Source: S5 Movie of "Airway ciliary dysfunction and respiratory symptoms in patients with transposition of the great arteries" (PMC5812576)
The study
The authors recruited patients with isolated transposition of the great arteries (TGA), a congenital heart defect, without other visceral laterality defects. They scraped epithelium from the inferior nasal turbinate and filmed the cilia by video-microscopy. Investigators blinded to clinical status scored ciliary motion. The study also measured nasal nitric oxide, recorded respiratory symptoms and sequenced exomes.

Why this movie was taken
It is one of a set of example recordings of ciliary motion, which includes a healthy control and several TGA patients. This one shows nasal epithelium from TGA patient 7152. It is a single greyscale transmitted-light view with no fluorescent marker or colour code. The caption does not say whether the tissue is the original scrape or was re-grown in culture (reciliated). The file has about 500 frames of 260 by 188 pixels; the frame interval is not given and no clock is printed. A white scale bar is at lower right, but its length is not stated in the text available.

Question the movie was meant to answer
How do the cilia on this patient's nasal epithelium move, and is their motion normal or not?

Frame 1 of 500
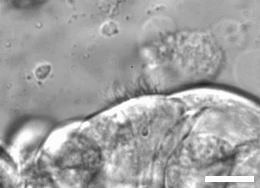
This is a strip of nasal airway epithelium seen edge-on, in which a multiciliated cell meets the fluid with a tuft of motile cilia while its visible neighbours present smooth, domed, apparently bare apical surfaces. In healthy airway, each such cell carries a couple of hundred cilia built on 9+2 axonemes. Dynein arms burn ATP to slide the doublet microtubules, and the radial spokes, central pair and nexin links turn sliding into a planar bend: a stiff, fast power stroke and a curled recovery stroke, usually around ten times a second, coordinated to push mucus along.

The recording asks whether this patient's cilia make that stroke. The link to the heart is that motile cilia in the embryonic node help set left-right asymmetry, using many of the same motor proteins, so a shared defect could appear in both places.

Here the cilia stand upright to slightly tilted, of fairly ordinary length but in a short, sparse-looking patch, with individual shafts resolvable and not all parallel. So ciliogenesis has happened in this cell; beating cannot be judged from one frame. The bare neighbours could be non-ciliated cells or cells that lost cilia, and rounded cells and debris loose in the fluid probably reflect scraping or handling.

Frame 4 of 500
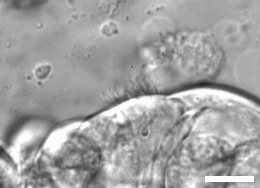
The cilia are moving, so at least some dynein arms in this patch are probably active. Over these three frame steps, the shafts on the downhill half of the tuft shift from fairly upright toward a lower lean over the bare apical surface beside them. Those at the opposite end, next to the large domed neighbour, keep nearly the same tilt and change mainly at their tips.

The cell's apical edge, its neighbours and the loose cells in the fluid hold still, which argues against drift or a passing current bending the cilia passively. The best reading is active bending, uneven across one cell's tuft. That could be different phases of a metachronal wave, or some cilia with reduced amplitude.

Three steps do not cover a recognisable power and recovery stroke, and without a frame interval they give no beat frequency. The still particles show no detectable transport yet, but most lie well beyond the ciliary tips and the sample is short.

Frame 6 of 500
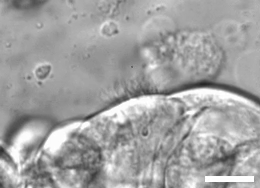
The downhill cilia are probably near the end of their lean toward the bare surface. Over these two frame steps the lower parts of the shafts creep slightly further downhill, the upper parts begin to tip back the other way, and the movement is only a small fraction of a cilium's length. Slowing like this is what would come before dynein activity switches to the opposite side of the axoneme, which is what makes a cilium oscillate, but a completed change of direction is not yet shown.

The outermost downhill shafts curve slightly, tips turned up, so some sliding is probably being converted into bend. The cilia beside the domed neighbour hardly move. This could mean reduced or uncoordinated bending, but a beat plane tilted toward the viewer would also foreshorten the stroke, and so few frames may sample only one end of it.

The loose cells and the bare neighbours stay put, so there is still no visible transport.

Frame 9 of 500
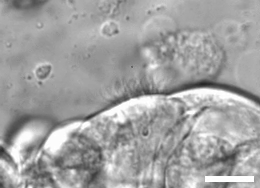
The tuft has now changed direction. Around the seventh frame the downhill cilia reach their lowest lean and begin to rise toward the domed neighbour, gaining speed with each frame step; the middle cilia and those beside the domed neighbour start to tip the same way, though less. Dynein activity has therefore probably switched sides across most of the patch within a few frames, which suggests these cilia are at least loosely in step. At the end beside the domed neighbour a few fine shafts also become easier to see against the loose cell cluster.

The movement so far is still small. That could reflect weak bending, but only the start of this swing has been seen. For scale, similar nasal recordings have been made at 200 frames per second (PMC10825948), and healthy nasal cilia beat at about 10 Hz at body temperature (PMC7545929), which would spread one beat over about 20 frames; this movie's own frame interval is unknown.

The epithelial cells keep their shape, and the loose cells show no clear transport.

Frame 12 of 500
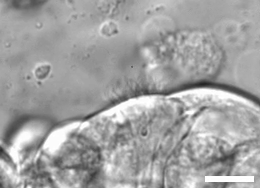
The downhill cilia are now swinging up, and this is their fastest movement so far. From the middle of the tuft to its downhill edge, shafts that splayed toward the bare surface rise toward the domed neighbour, their upper parts travelling over three frame steps about as far as in all the earlier frames together. The middle cilia and those beside the domed neighbour move the same way more slowly. This could be the early part of a power stroke directed toward the domed neighbour, but its full arc is not yet seen.

The epithelium and the loose cells shift together very slightly the other way. This is movement of the whole preparation, not ciliary transport or cell deformation, and it runs against the cilia, so it cannot account for their swing. Active bending is therefore well supported.

Some tips cross the shafts beside them. Neighbouring cilia may not be exactly in step, perhaps because their basal bodies are imperfectly aligned, but overlap of cilia at different depths could look the same.

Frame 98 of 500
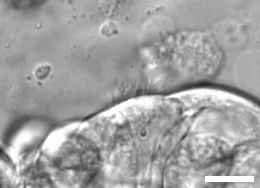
The cilia beat slowly: from the last note to this one they complete only about one and a half cycles. The downhill shafts finish standing up by about frame 36, lean low over the bare surface by about frame 66-69, and are now nearly upright again, tips tilting toward the domed neighbour. A full cycle therefore takes about 60 frames, and the first 12 frames covered only about a fifth of one, which explains why the movement looked so small. Dynein activity alternates across the axonemes, with ATP available, which rules out wholly immotile cilia.

The arc is not short everywhere. The outermost downhill tips swing by about a cilium's length and bow as they lean; the middle cilia swing less. All parts of the tuft turn at roughly the same time. Oblique streaks under the loose cell cluster also change angle, probably from cilia at another depth.

The loose cells swing with the beat. Relative to the epithelium they move toward the domed neighbour as the cilia rise and back as they lean, by about a tenth of a cilium's length, near the tuft and far from it alike. The cilia are therefore probably moving fluid to and fro, without clear net transport so far.

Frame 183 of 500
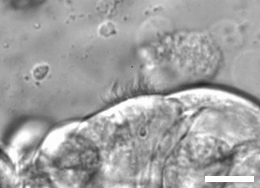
The cilia have gone through more than one further slow beat and now show its two halves clearly. After standing upright near frame 102, the downhill shafts lean low by about frame 132, rise again in a burst of roughly 12-15 frames, and then take about 35 frames to lean back. On that slow return they bow downhill with their tips still turned back toward the domed neighbour, as they do now. Dynein sliding is therefore converted into curvature in at least these axonemes, and the beat has the asymmetry expected of a quicker, straighter power stroke toward the domed neighbour and a slower, curved recovery stroke.

The whole tuft moves downhill together at this moment. The middle cilia stand more upright than the bowed downhill ones, which could be a small phase difference or a smaller arc, but the parts still turn within a few frames of one another.

The loose cells lie slightly further downhill relative to the epithelium than at the last note, because they have been caught at another point in their swing. They swung downhill, uphill and downhill again with the tuft, by similar amounts near and far, so the fluid is rocked by the beat without clear net transport.

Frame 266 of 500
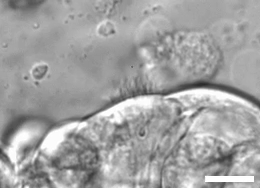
The cilia are still beating at the same slow pace, so the axonemes still have ATP and working dynein with no sign of running down. The downhill shafts were low at about frame 196, upright at about 220 and low again at about 250, a cycle of a little under 60 frames, and they are now part of the way up another rise. Over the last eleven frames the downhill, middle and dome-side cilia all move toward the domed neighbour, the downhill ones furthest, so different postures at either end of that stretch are two phases of one beat, not cilia out of step.

The loose cells and fine debris again swing once per beat relative to the epithelium, the large cell cluster just beyond the tips included. Their slow downhill creep is shared by the epithelium, so it is drift of the whole preparation. Each push toward the domed neighbour is largely undone on the return, so fluid is moved back and forth but not clearly carried along. A single sparse patch might achieve little more than this even with a sound stroke.

The neighbouring cells keep their smooth domes and show no beating cilia, so the activity here comes from this one patch.

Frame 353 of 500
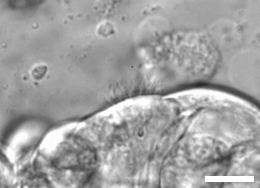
The cilia are still beating, so dynein and ATP supply have held up, but the parts of the tuft are beginning to come apart in time. The downhill shafts were low near frame 309 and upright near 336, and are now starting to lean down again with curved tips. The dome-side cilia reach their turning points about ten frames later, and over the last eleven frames the middle cilia hardly move while the downhill ones lean. In the preceding beats these parts turned more nearly together. Weaker coupling through the fluid or cilia beating at slightly different rates could do this; a slow change in focus may add to it by showing different cilia.

The cycle is still about 55-60 frames, and fine shafts remain visible across the patch, so its sparse look at times reflects phase or focus as well as cilia number.

The large loose cluster still swings to and fro with the tuft, but less widely in the latest beat, as would happen if the cilia push less together. The rest of the downhill movement is shared by the epithelium and is drift. The bare domed cells keep their shape and show no cilia.

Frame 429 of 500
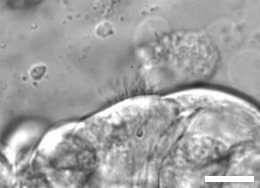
The downhill cilia are rising toward the domed neighbour again, with a quicker burst over the last few frames, so these axonemes have kept working without visible fatigue. Fine, fairly straight shafts sweep up within about ten frames, against roughly thirty for the preceding downhill lean, so the uphill direction still looks like the power stroke. The middle shafts rise more steadily, and an outermost shaft is still low over the bare surface.

The parts of the tuft are now clearly out of step. When the downhill cilia stood upright near frame 382, the dome-side ones were at their lowest, and individual shafts start their upstroke at different times. The downhill cycle has shortened slightly, to about 53 frames, while the other parts do not follow it. Dynein still makes curvature, so the fault visible here is in timing among cilia more than in bending. Slightly different beat rates across the patch would produce this, but so would misaligned cilia or damage from handling.

The loose cells swing by about the same small amount as before but no longer simply follow the downhill cilia, and the rest of their downhill movement is shared by a cytoplasmic vesicle and the epithelial borders. No net pumping is shown.

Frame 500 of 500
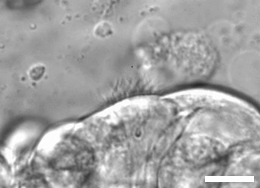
The cilia are still beating as the recording ends, but the last eleven frames catch the tuft almost at rest between strokes. The downhill shafts stood upright near frame 435, leaned low near 471 and have since risen unevenly; most now stand separate with tips toward the domed neighbour, while a fine outermost shaft still lies low. Little changes over the last eleven frames because this is a slow part of the beat, and the cycle remains about 55-60 frames. The parts of the tuft stay only loosely in step.

The loose cells still swing slightly, the large cluster less than in the early beats, and drift together with the cytoplasmic vesicle. There is no demonstrated net ciliary transport.

Overall, this patient's cilia are motile and bend through a recognisable cycle, a quicker, straighter rise and a slower, bowed return. The beat takes many frames, and cilia that first moved together lose their common timing. That suggests slow and increasingly uncoordinated motion, not immotility or stiffness. One sparse patch cannot separate an inherited axonemal defect from cooling, scraping or inflammatory damage, and it cannot by itself link the motion to the heart defect.

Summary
Nasal multiciliated cells clear mucus when axonemal dyneins slide doublet microtubules, the axoneme turns that sliding into bends, and neighbouring cilia coordinate their strokes. Here one sparse tuft of cilia, between bare domed neighbours, keeps beating from the first frames to frame 500, so dynein and ATP supply do not visibly run down. One cycle takes about 53-65 frames, so the movie holds about eight beats (downhill turns near frames 7, 69, 132, 196, 250, 309, 362, 415 and 471).

The beat has two unequal halves. The outermost shafts rise toward the large domed neighbour in roughly 10-15 frames, fairly straight (frames 139-151), then lean back over 30 frames or more while bowing (frames 160-192). That fits a power and a recovery stroke, and the outermost tips swing about a cilium's length. For the first 300 frames the parts of the tuft turn nearly together; after that they fall out of step.

For about the first 300 frames the loose cells swing once per beat relative to the epithelium, by about a tenth of a cilium's length, so the tuft probably rocks the fluid. They gain no clear net displacement: the downhill drift is shared by the epithelium.

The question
The movie answers partly. The cilia are motile and make a curved, asymmetric stroke, so they are neither immotile nor simply stiff. Their motion still looks abnormal in two ways. It is slow: in the study's healthy-control movie a cycle takes about 33 frames, and in four other patient movies about 25-46. If the frame rates match, this patient's cilia beat at roughly half the control rate; at 200 frames per second, used in similar nasal recordings (PMC10825948), that would be near 3 Hz. It also loses coordination, best seen from frame 310 onward.

Certainty is limited because the frame interval is not given, temperature is unknown and only one sparse patch is seen. Healthy nasal cilia can also become dyskinetic after hours at room temperature (PMC8305583). The movie cannot say whether the defect is inherited or acquired, or whether it relates to the heart defect.

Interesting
1. The beat is slow but its shape is largely kept. Outer dynein arms are thought to act mainly as accelerators and inner arms to set the waveform (PMC3555905), so weak outer-arm output is one guess; low temperature or low ATP would also fit. I am sure of the cycle length in frames, not in seconds. Recording at a known frame rate and 37 °C, then electron microscopy of the arms, would decide.

2. The tuft loses its common rhythm late in the movie: near frame 382 the downhill cilia stand upright while the dome-side ones are at their lowest. Different beat rates, weak fluid coupling or misaligned basal feet could cause it, and a focus change may add to it. I am moderately sure of the change. Longer top-view tracking and basal-foot imaging would test it.

3. The loose cells swing with the cilia near the tuft and far from it alike, and the nearby cluster swings less once the tuft is out of step. Ciliary pumping that largely cancels over each beat is the likeliest cause, but an unseen ciliated patch could contribute. Tracking beads before and after stopping the beat with a dynein inhibitor would decide. The fine flicker of the bare cell border is mostly a separate matter: the whole field, loose cells included, shakes together every 10-14 frames, so it is mainly vibration of the preparation.

